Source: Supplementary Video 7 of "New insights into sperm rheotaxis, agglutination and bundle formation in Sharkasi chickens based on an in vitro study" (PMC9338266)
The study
The authors load freshly collected, diluted semen from naked neck Sharkasi roosters into a microchannel roughly modelling the cross-section of the hen's sperm storage tubules, and study how the sperm move and associate with each other in flowing fluid.

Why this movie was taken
It belongs to the part on how sperm behave towards each other and towards surfaces in flow. The text cites it for a moment when the flow is getting slower. Phase contrast, single view, no fluorescent marker; the sperm are unlabelled and untreated apart from dilution in Beltsville poultry semen extender (usually 1:40). The paper calls single cells lonesome sperm and the long threads sperm bundles. The channel is 200 µm wide, 20 µm high and 3.6 cm long; flow is driven by hydrostatic pressure, on average 33 ± 5 µm/s in the study. The speed and direction of flow in this movie are not stated. No clock or scale bar is printed; frame rate and playback speed are not stated for this file, and many frames are repeats.

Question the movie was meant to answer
How are the sperm and sperm threads arranged in the channel as the flow slows, and does this change with time?

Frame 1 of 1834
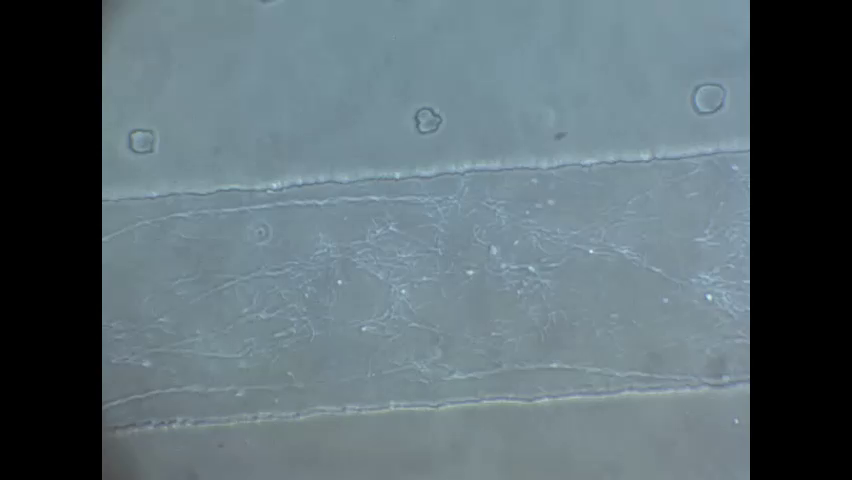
The system is a population of rooster sperm confined in a shallow channel that stands in for the hen's sperm storage tubules, where sperm can stay fertile for days to weeks. Each rooster sperm is a thin thread: a narrow, slightly curved head, a short mitochondria-bearing midpiece, and a long flagellum whose dynein-driven bending propels the cell. In flow, sperm of many species turn upstream (rheotaxis), because shear near a surface swings the tail downstream, and they tend to collect along walls. The experiment asks how lonesome sperm and bundles arrange themselves as that orienting shear weakens.

At the start, many sperm are already associated. Long, nearly continuous bundles run beside both side walls, roughly parallel to the channel axis. Judged against the 200 µm channel width, the upper one spans at least 300 µm, about three times the roughly 100 µm length of a Sharkasi sperm (PMC9640612), so it must contain several cells joined or overlapping along its length. Mid-channel, sperm form looser, branching tufts with cells splayed at many angles, separated by nearly empty fluid; scattered filaments much shorter than a whole sperm are probably lonesome cells showing mainly head and midpiece. In other work, Sharkasi bundles carry an adhesive coat, stick to walls and run parallel in flow, but link into nets when the fluid is still (PMC9640612). The wall alignment fits ordering by shear and surfaces, while the tufts may reflect weaker alignment or adhesion. One still cannot show beating, swimming or flow direction.

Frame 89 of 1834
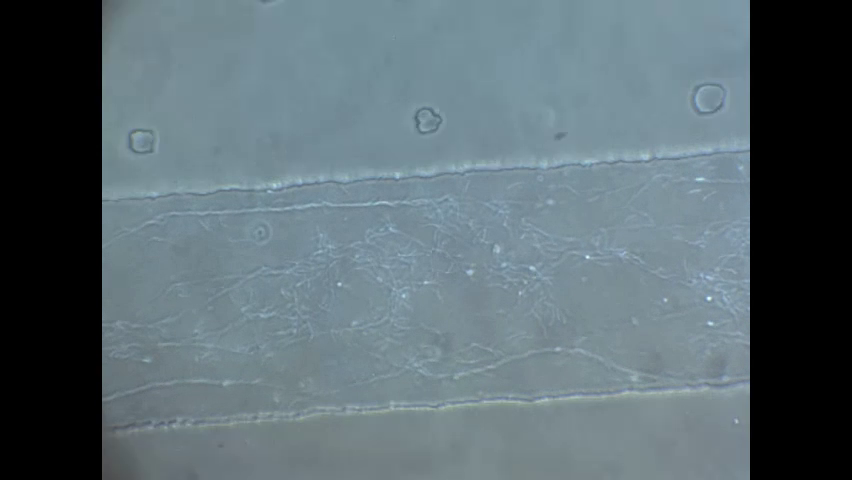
The sperm associations stay where they were, but the long bundles flex. The bundle by the lower wall bows inward between its wall end and a mid-channel tuft, its crest moving roughly 15 µm toward the channel centre (judged against the 200 µm width). It does so in two steps, with a pause between, rather than as a steady drift. Probably it is held near both ends: as drag that kept it taut weakens, the flagella pushing along it could buckle it. Sideways drag or more cells joining could do the same. The upper bundle stays beside its wall and looks straighter and more compact.

The mid-channel tufts keep their positions while the fine filaments within them change arrangement, which suggests sperm attached to the floor, ceiling or one another, some perhaps still beating. The bright particles within the tufts barely shift, so they may be anchored too. Free bodies do travel: late on, one enters along the lower wall and covers about 60 µm beside the bundle's wall end, toward the tuft, so flow has not stopped or the body swims. No large bundle forms or dissolves yet.

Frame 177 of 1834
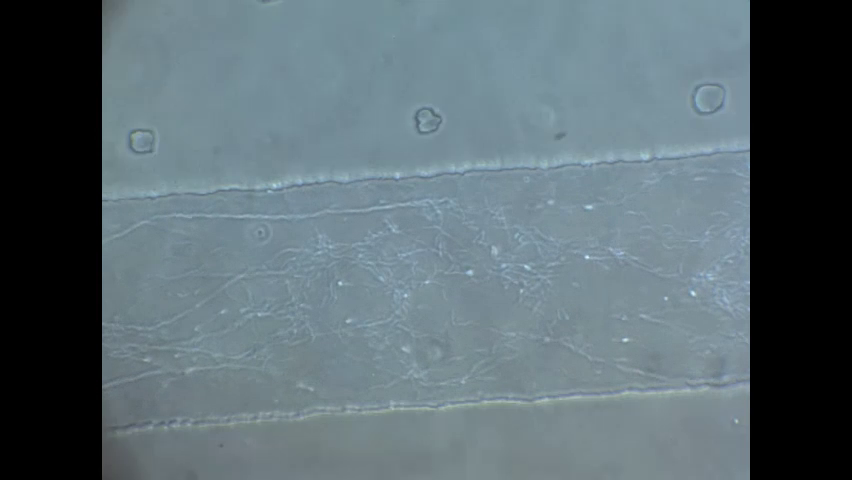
The lower-wall bundle comes apart after its bend sharpens. Its crest first becomes an angular peak, with a fine strand bridging it to the mid-channel tuft. The side nearer the tuft then fades into short, splayed filaments, while the side running to the wall persists as a thinner, broken thread. Probably the sperm were only loosely joined, so divergent flagellar thrust or a sideways pull from the tuft could separate them. Part of the bundle may also have left the focal plane.

Disassembly is not general: the upper bundle stays intact, and on the far side of the tuft, some 75 µm off the lower wall, sperm now form a long, smooth strand running obliquely into the mid-channel tuft. This suggests cells are being redistributed between associations.

Bright bodies travel through this network, all away from the peaked bundle's wall end and toward or past the tuft: one by about 75 µm above the bundle, one by about 110 µm near the upper wall, and one weaving nearly 200 µm along the lower wall and bundle. Residual flow probably carries the slower ones, while the fastest may also be swimming; the tufts hold.

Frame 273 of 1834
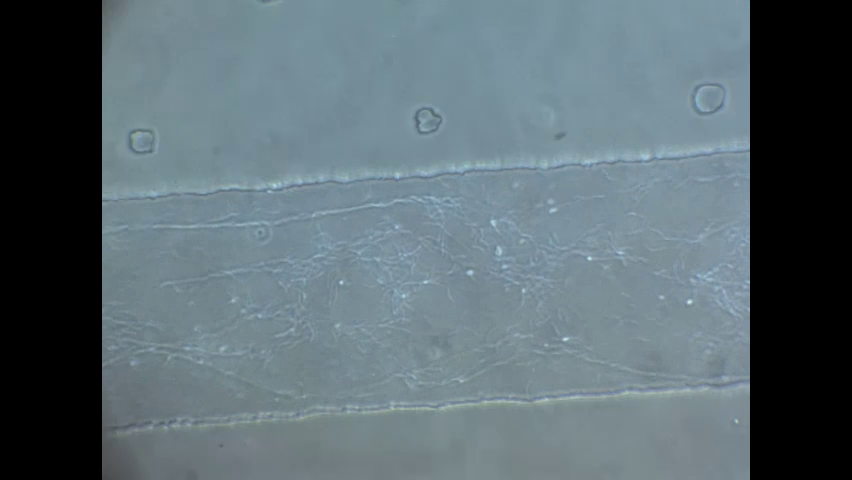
The sperm keep trading places between associations, with breakage and realignment under way together. The long strand that ran into the mid-channel tuft parts abruptly early on. Its tuft side persists as a straight thread with a free tip, nearly parallel to the channel axis, while the rest falls back into splayed filaments. The join was therefore weak, and such strands probably hold by contact or entanglement.

The free tip points the way bright bodies drift: two move by about 25 and 55 µm, so the thread probably trails from its anchored tuft in residual flow. A third goes about 155 µm the same way on a winding path through the tuft's filaments, much faster than the others, so it is probably swimming as well.

Nearer the lower wall, another bundle's free end swings more gradually until it reaches the wall. It points against that drift, so its sperm may be swimming upstream, though adhesion could also hold it.

The upper bundle straightens along the axis. The lower bundle's wall side, broken earlier, is again a smoother, continuous thread, so its disassembly was at least partly reversible or it had left focus.

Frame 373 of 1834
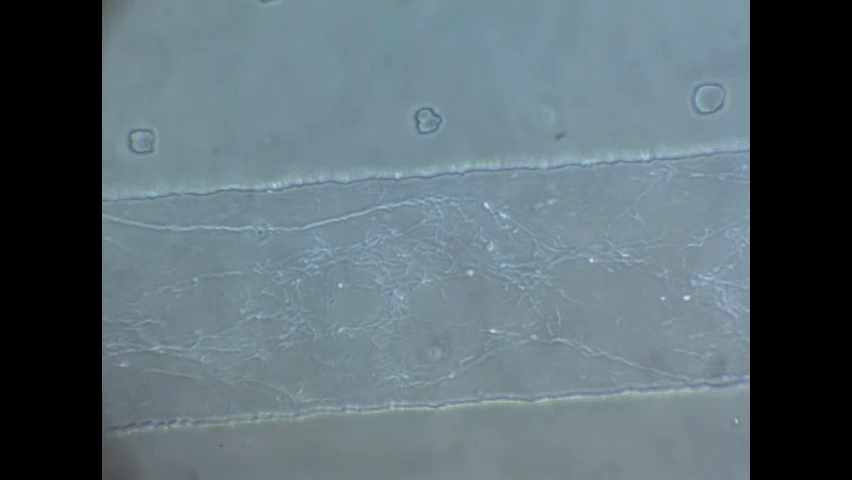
The associations keep flexing and changing partners, and none of them settles into a fixed alignment. The upper bundle stays joined but reverses its earlier straightening. Progressively, its far stretch swings about 10 µm toward the upper wall while its middle sags a few micrometres inward, and its tuft end holds. The bundle therefore behaves as a flexible, coherent strand held at one end. Unequal flagellar pushing along it or a change in the sideways drag could bend it; I cannot separate these.

The free mid-channel thread is less cohesive: its tip first curves toward the lower wall, then it frays into short pieces, again suggesting weak joins. Beyond the tufts, sperm near the upper wall hold together as an oblique strand for most of the interval, which breaks up late. On the lower wall's other side, sperm form a clearer peaked strand again, continuous from the wall to the crest that came apart earlier. The neighbouring bundle stays at the wall, but its end splays.

One bright body near that crest drifts about 60 µm in the earlier direction, so residual flow has probably not stopped. Another near the upper wall covers about 40 µm and then halts beside a tuft, probably caught by its sperm.

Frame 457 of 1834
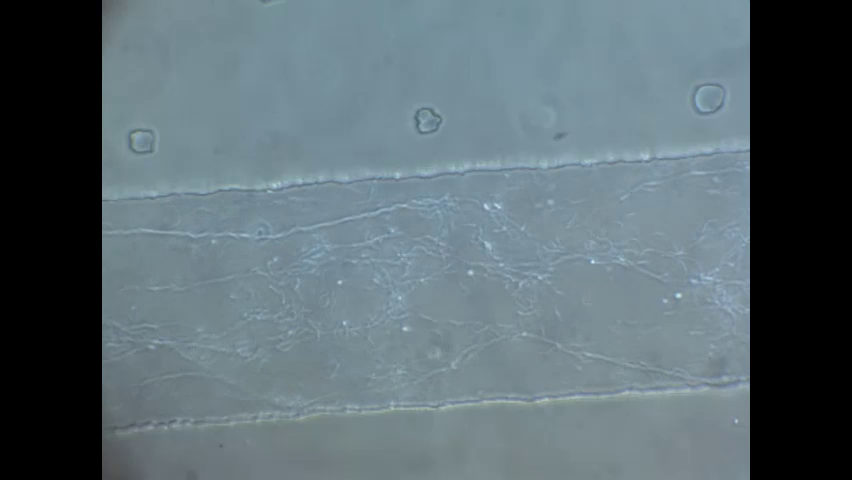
Sperm bundles are again forming in some places while they fray in others, so slowing flow has not pushed the population toward one arrangement. The upper bundle reverses its last bend: its far stretch swings about 13 µm back into the channel, mostly early, then largely holds, while its tuft end stays put. This supports a flexible strand anchored at one end.

The peaked strand by the lower wall narrows to a sharper crest with both arms joined, and the frayed mid-channel thread is longer and smoother. Late on, sperm also line up again as a strand near the upper wall, beyond the tufts, where the earlier one broke up, while the neighbouring lower-wall bundle thins to a faint line. Cells probably keep rejoining through contact, though focus shifts could contribute.

One bright body drifts about 75 µm in the earlier direction, quickly at first, then more slowly. Flow may be weakening, or the nearby tuft may be hindering it.

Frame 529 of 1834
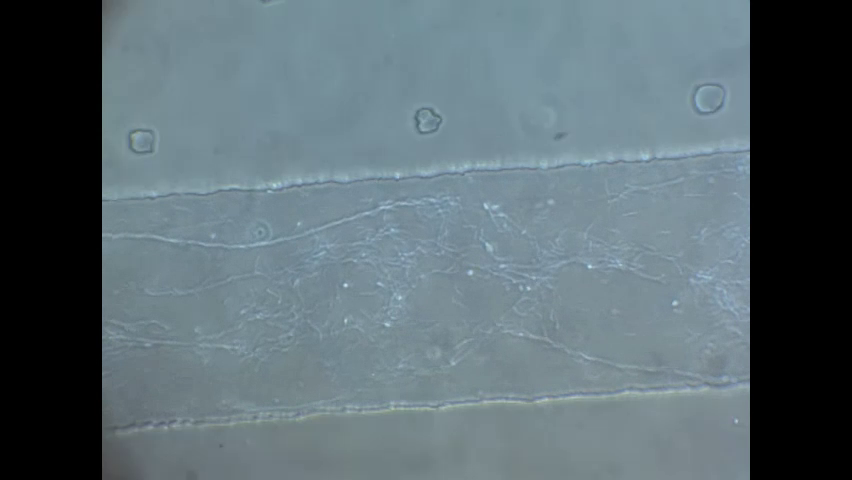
The long bundles slacken rather than straighten, as expected if the drag that stretches them is weakening. The upper bundle stays joined and held at its tuft end, but its middle sags about 6 µm farther inward, mainly mid-interval, then holds as a smooth, shallow curve. Unequal flagellar pushing could bend it too.

By the lower wall, the peaked strand comes apart again on its tuft side, leaving separate short filaments, while the wall-side arm persists as a continuous thread that bows toward the wall. This repeated failure near the crest supports a weak contact joint there. The thinned neighbouring line shrinks to a faint stretch along the wall, by dispersal or loss of focus, as sperm in the tuft above align into a straighter thread along the axis.

The larger bright bodies I can follow shift less than about 20 µm, unlike the earlier long drifts. The one that had been drifting reaches the edge of the mid-channel tuft and stays there, so its stop is better explained by capture among the sperm than by flow alone; weaker flow remains possible.

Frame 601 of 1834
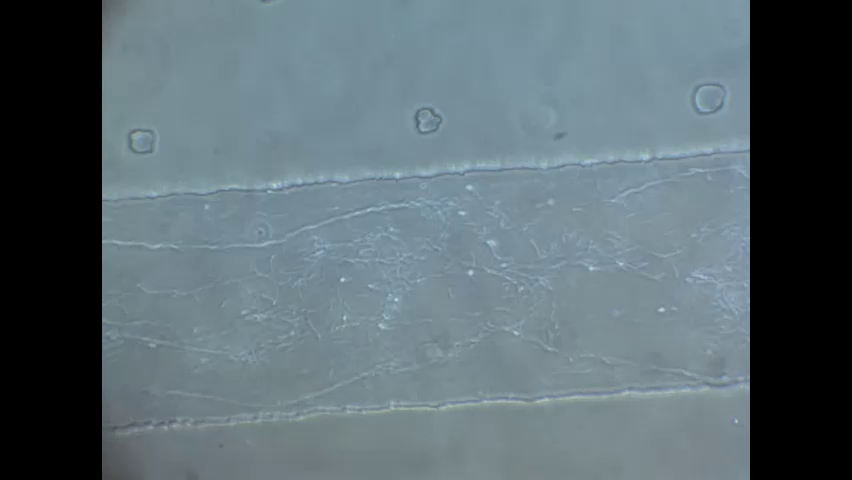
Sperm rebuild the peaked strand's broken arm on a grand scale while neighbouring associations thin, so the slackening is not a general breakdown. Early on, faint filaments along the lower wall extend and join. By the end, one long arm rises smoothly from the wall to the crest near the mid-channel tufts, about 200 µm away, and a thinner arm leaves the same wall contact at a shallow angle in the earlier drift direction, along the route of the bundle that had thinned away there. Probably cells gather where wall and crest both hold them, though a strand returning into focus could look similar.

The upper bundle stays joined and held at its tuft end. Its far stretch swings about 6 µm inward and flattens along the axis, concentrating the curve into a sharper bend, as uneven flagellar thrust or drag could do.

Near the upper wall, sperm extend their strand into a clearer arc, whereas the peaked strand's wall-side arm becomes faint and broken.

Two small bright bodies travel about 25 to 30 µm across the channel to or toward the upper wall, one after leaving the upper bundle, and two larger ones come away from a tuft. Crossing at right angles to the axis is not simple drift, so swimming or local currents probably move them.

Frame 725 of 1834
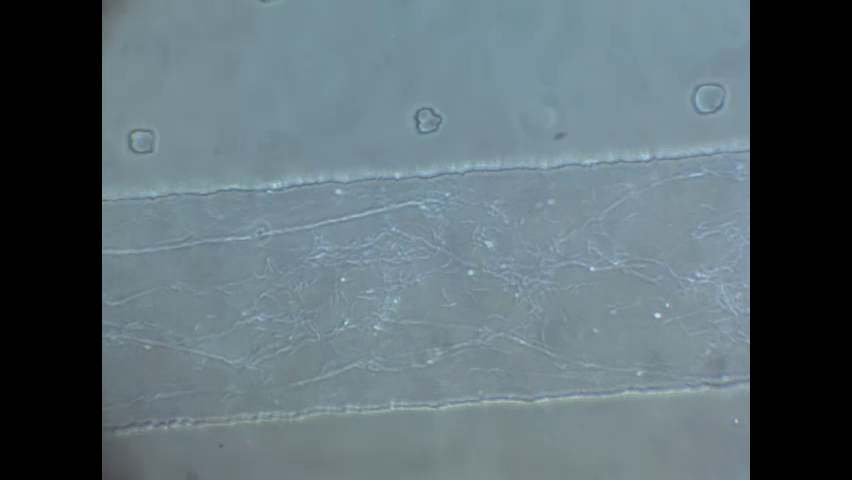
The sperm bundles are drawn out and linked up again, so the slackening was temporary. The upper bundle loses its sharp bend, sags briefly midway, then becomes an almost straight thread: its middle swings about 7 µm toward the upper wall and its far stretch about as far inward, while its tuft end holds.

Flow drag could pull it straight. A bright body freed from the tuft moves about 110 µm along the upper wall through the interval, in the earlier direction, the way the bundle trails. A fine filament stretches behind it at times, so it may be a flagellated cell, or a clump still tethered to sperm; drift and swimming could both contribute. A second body crosses a shorter gap and settles at the bundle's tuft end, probably caught there.

Beyond the tufts, sperm extend the upper-wall arc about 50 µm into the mid-channel tuft, and by the lower wall the peaked strand regains both arms. The long tuft-side arm's wall end lifts inward, probably because it adheres weakly there, and the thin arm beyond it fades and is partly replaced. Contacts evidently remain reversible.

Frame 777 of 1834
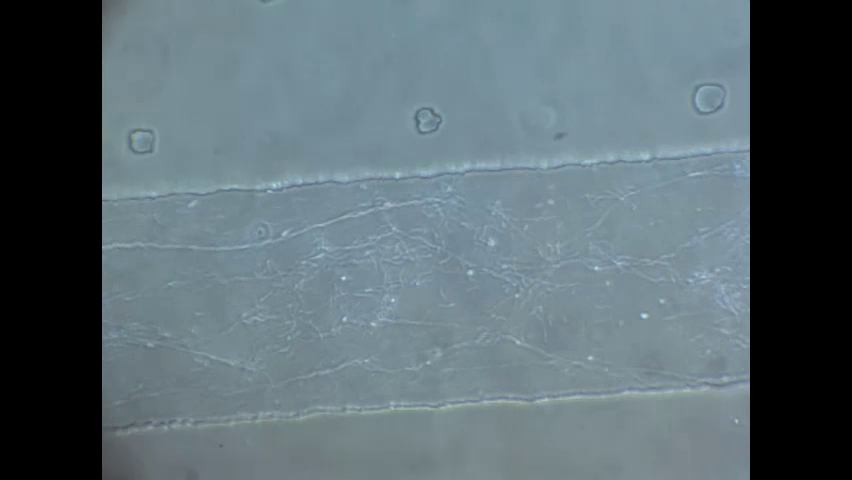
The upper bundle buckles again while staying joined, so its straightening was brief. After an early quiet phase its middle swings about 9 µm inward, while its far stretch and the part nearer the tuft each move a few micrometres toward the upper wall, making a shallow S. Uneven flagellar thrust between more anchored points, or local drag, could do this.

Bright bodies now travel in opposing directions. One enters beside the upper wall and covers roughly 75 µm toward the tuft, against the earlier drift, while another near the lower wall moves about 45 µm with it. A single uniform flow cannot explain both: swimming cells or currents driven by beating bundles probably contribute. The body that was drifting along the upper wall crosses to the upper bundle and then slides along it, possibly joining it.

Beyond the tufts, the upper-wall arc breaks late into a short remnant and splayed filaments, and the mid-channel thread below the upper bundle thins to fragments. The peaked lower strand keeps both arms. Bundling remains local and reversible.

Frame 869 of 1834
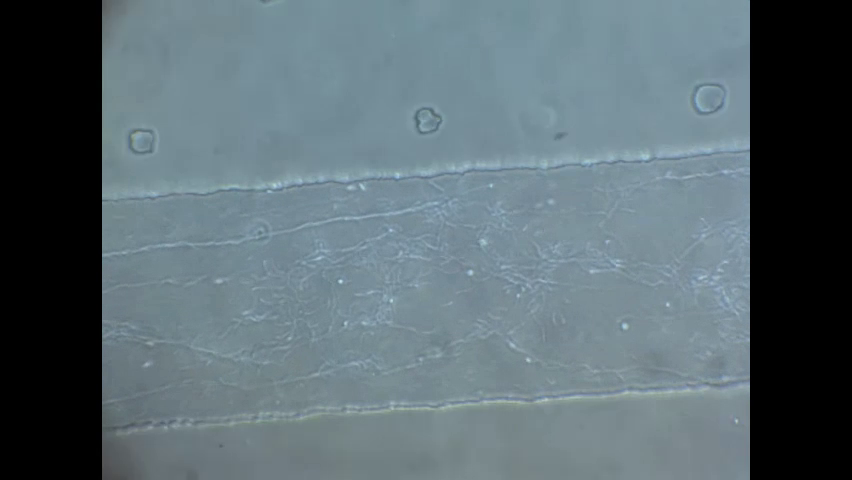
The upper bundle straightens again, this time apparently as a bright body leaves it. It first kinks more sharply where the body sits, then quickly becomes an almost straight thread, its far stretch about 8 µm farther inward and its middle about 5 µm nearer the upper wall. Once free, the body moves roughly 60 µm from the bundle to the mid-channel thread, with a faint filament trailing behind. The body may be a cell or clump that was tugging the bundle, so its earlier arrival was at most a temporary join; flagellar forces could also have straightened it.

Traffic stays two-way. One body advances steadily by about 140 µm beside the upper wall toward the tuft, past another that hangs there almost still, while one along the peaked lower strand goes about 60 µm the other way. Late on, a further body enters along the neighbouring lower thread, also against the drift. Sustained opposing transport strengthens the case for swimming or local currents.

Meanwhile the peaked strand frays near its crest again, but sperm near the lower wall line up into a longer, clearer thread. Beyond the tufts, the upper-wall remnant lies closer to the axis.

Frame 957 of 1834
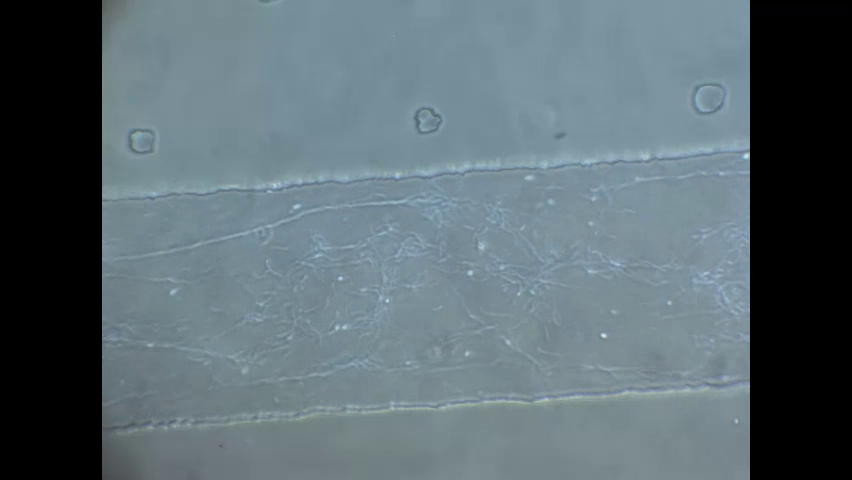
The upper bundle arches again while staying joined. After a quiet start, its middle swings about 11 µm toward the upper wall as its far end shifts slightly inward. A bright body reaches the crest and then seems to slide past it. The arching begins before visible contact, which weakens the idea that such bodies drive the bending; uneven flagellar thrust remains plausible, though an unseen tail could link them.

The two-way traffic now looks more like swimming. Two bodies starting side by side near the upper wall move apart, one about 50 µm away from the tuft and the other toward and apparently past it. Another travels roughly 85 µm toward the tuft along the lower thread, perhaps guided by its surface. Local recirculation is not excluded.

Meanwhile the peaked strand loses its arm, leaving a fragment below the crest, while sperm nearer the lower wall form a straighter, nearly axial thread. The mid-channel thread shortens and fragments. Beyond the tufts, the upper-wall arc re-extends about 50 µm, so joining and breakage continue together.

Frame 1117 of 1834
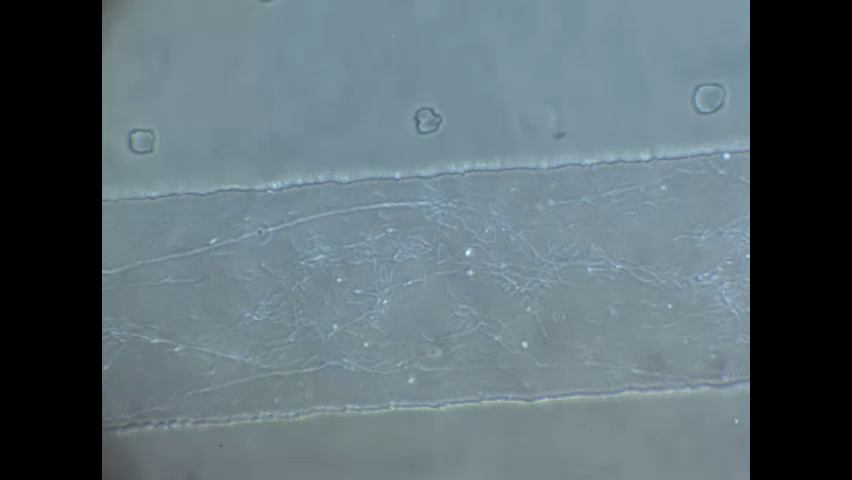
Axial traffic now suggests both swimming and residual flow. A bright body runs about 175 µm along the upper wall, past the tufts and against the earlier drift, at steady speed until it is lost from view. A second counter-mover, the body that had followed the lower thread, crosses to the lower wall, follows it, leaves it again and gains about 145 µm against the drift. Meanwhile four others go the opposite way: two between tufts and lower wall by about 65 and 90 µm, one through the tuft by about 145 µm, and one along the upper bundle away from its tuft by nearly 80 µm. Counter-movers that touch and leave walls among drifting neighbours are probably swimmers, the slower drifters perhaps carried; recirculation remains possible.

The upper bundle stays joined and anchored. Its far stretch wavers, then late and quickly swings about 12 µm inward, leaving a smooth curve.

Sperm rebuild the peaked strand early, with a long arm curving along the lower wall, but it fragments by the end. The upper-wall arc also sags inward and loses its far part, roughly after the fast body passes, which may be coincidence. Meanwhile the lower-wall thread strengthens and sperm form a new short thread between the mid-channel tufts, so ordering is still exchanged, not lost.

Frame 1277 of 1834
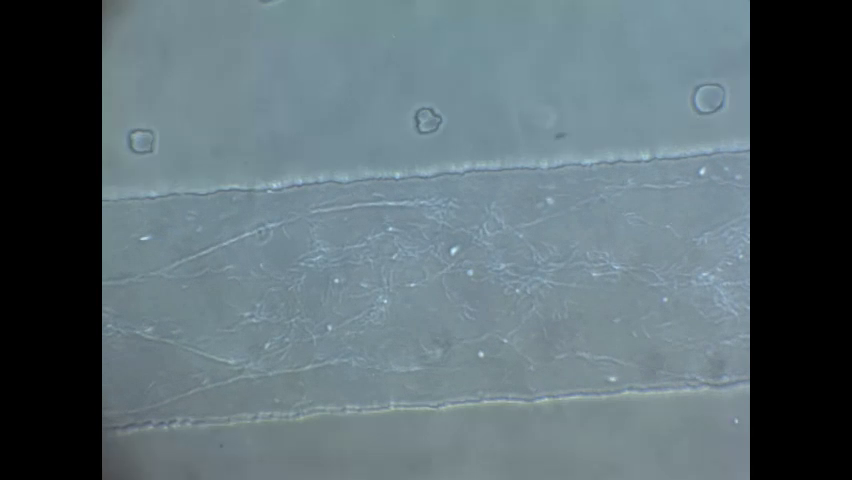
The slow-moving bodies now share one direction, which strengthens the case for weak residual flow with occasional swimming against it. Four bodies drift in the earlier direction, by about 12 to 85 µm; one of them comes off the upper bundle and covers about 60 µm. Meanwhile the body that had been working its way along the lower wall travels about 175 µm the opposite way, passing within about 35 µm of a body drifting with the others. It can be followed without a break, now touching the wall and now a little off it, so it is probably a wall-following, upstream swimmer, though a local return current remains possible.

The upper bundle's far end sinks about 10 µm inward, and late on the bundle appears to part into two offset strands. The tuft-side piece stays anchored, so even this long-lived bundle may be held by overlapping cells.

Elsewhere the peaked strand re-forms briefly, then breaks on its tuft side, its wall-side arm fading later. Beyond the tufts, sperm rebuild the upper-wall arc, about 50 µm longer, and the lower-wall thread extends about 60 µm to the wall. Order is again redistributed.

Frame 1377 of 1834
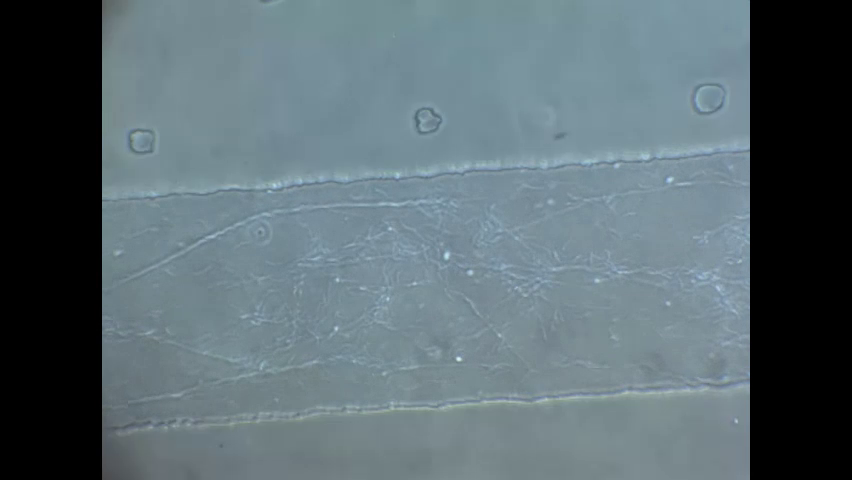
The upper bundle behaves as one strand again. Its two offset pieces reunite early, then its middle arches about 10 µm toward the upper wall, its far end sinks about 6 µm inward and its tuft end stays anchored. Such quick rejoining suggests overlapping, sliding cells, though the gap may partly have been a loss of focus.

Sperm also link the associations differently. The peaked strand's outer arm joins filaments rising to the mid-channel tuft, giving an oblique thread of roughly 125 µm by the end. The upper-wall arc breaks up partly, then re-forms and lengthens, and a straighter thread connects the tufts. Meanwhile the lower-wall thread's end lifts off the wall late.

Three bright bodies drift about 20 to 30 µm in the earlier direction; the two beyond the tufts speed up late, so residual flow may fluctuate rather than fade smoothly. The counter-moving body advances another 85 µm or so beside the lower wall, speeding up and lengthening in outline as it meets filaments there, until it leaves the view. Its acceleration against the drift again fits an upstream swimmer.

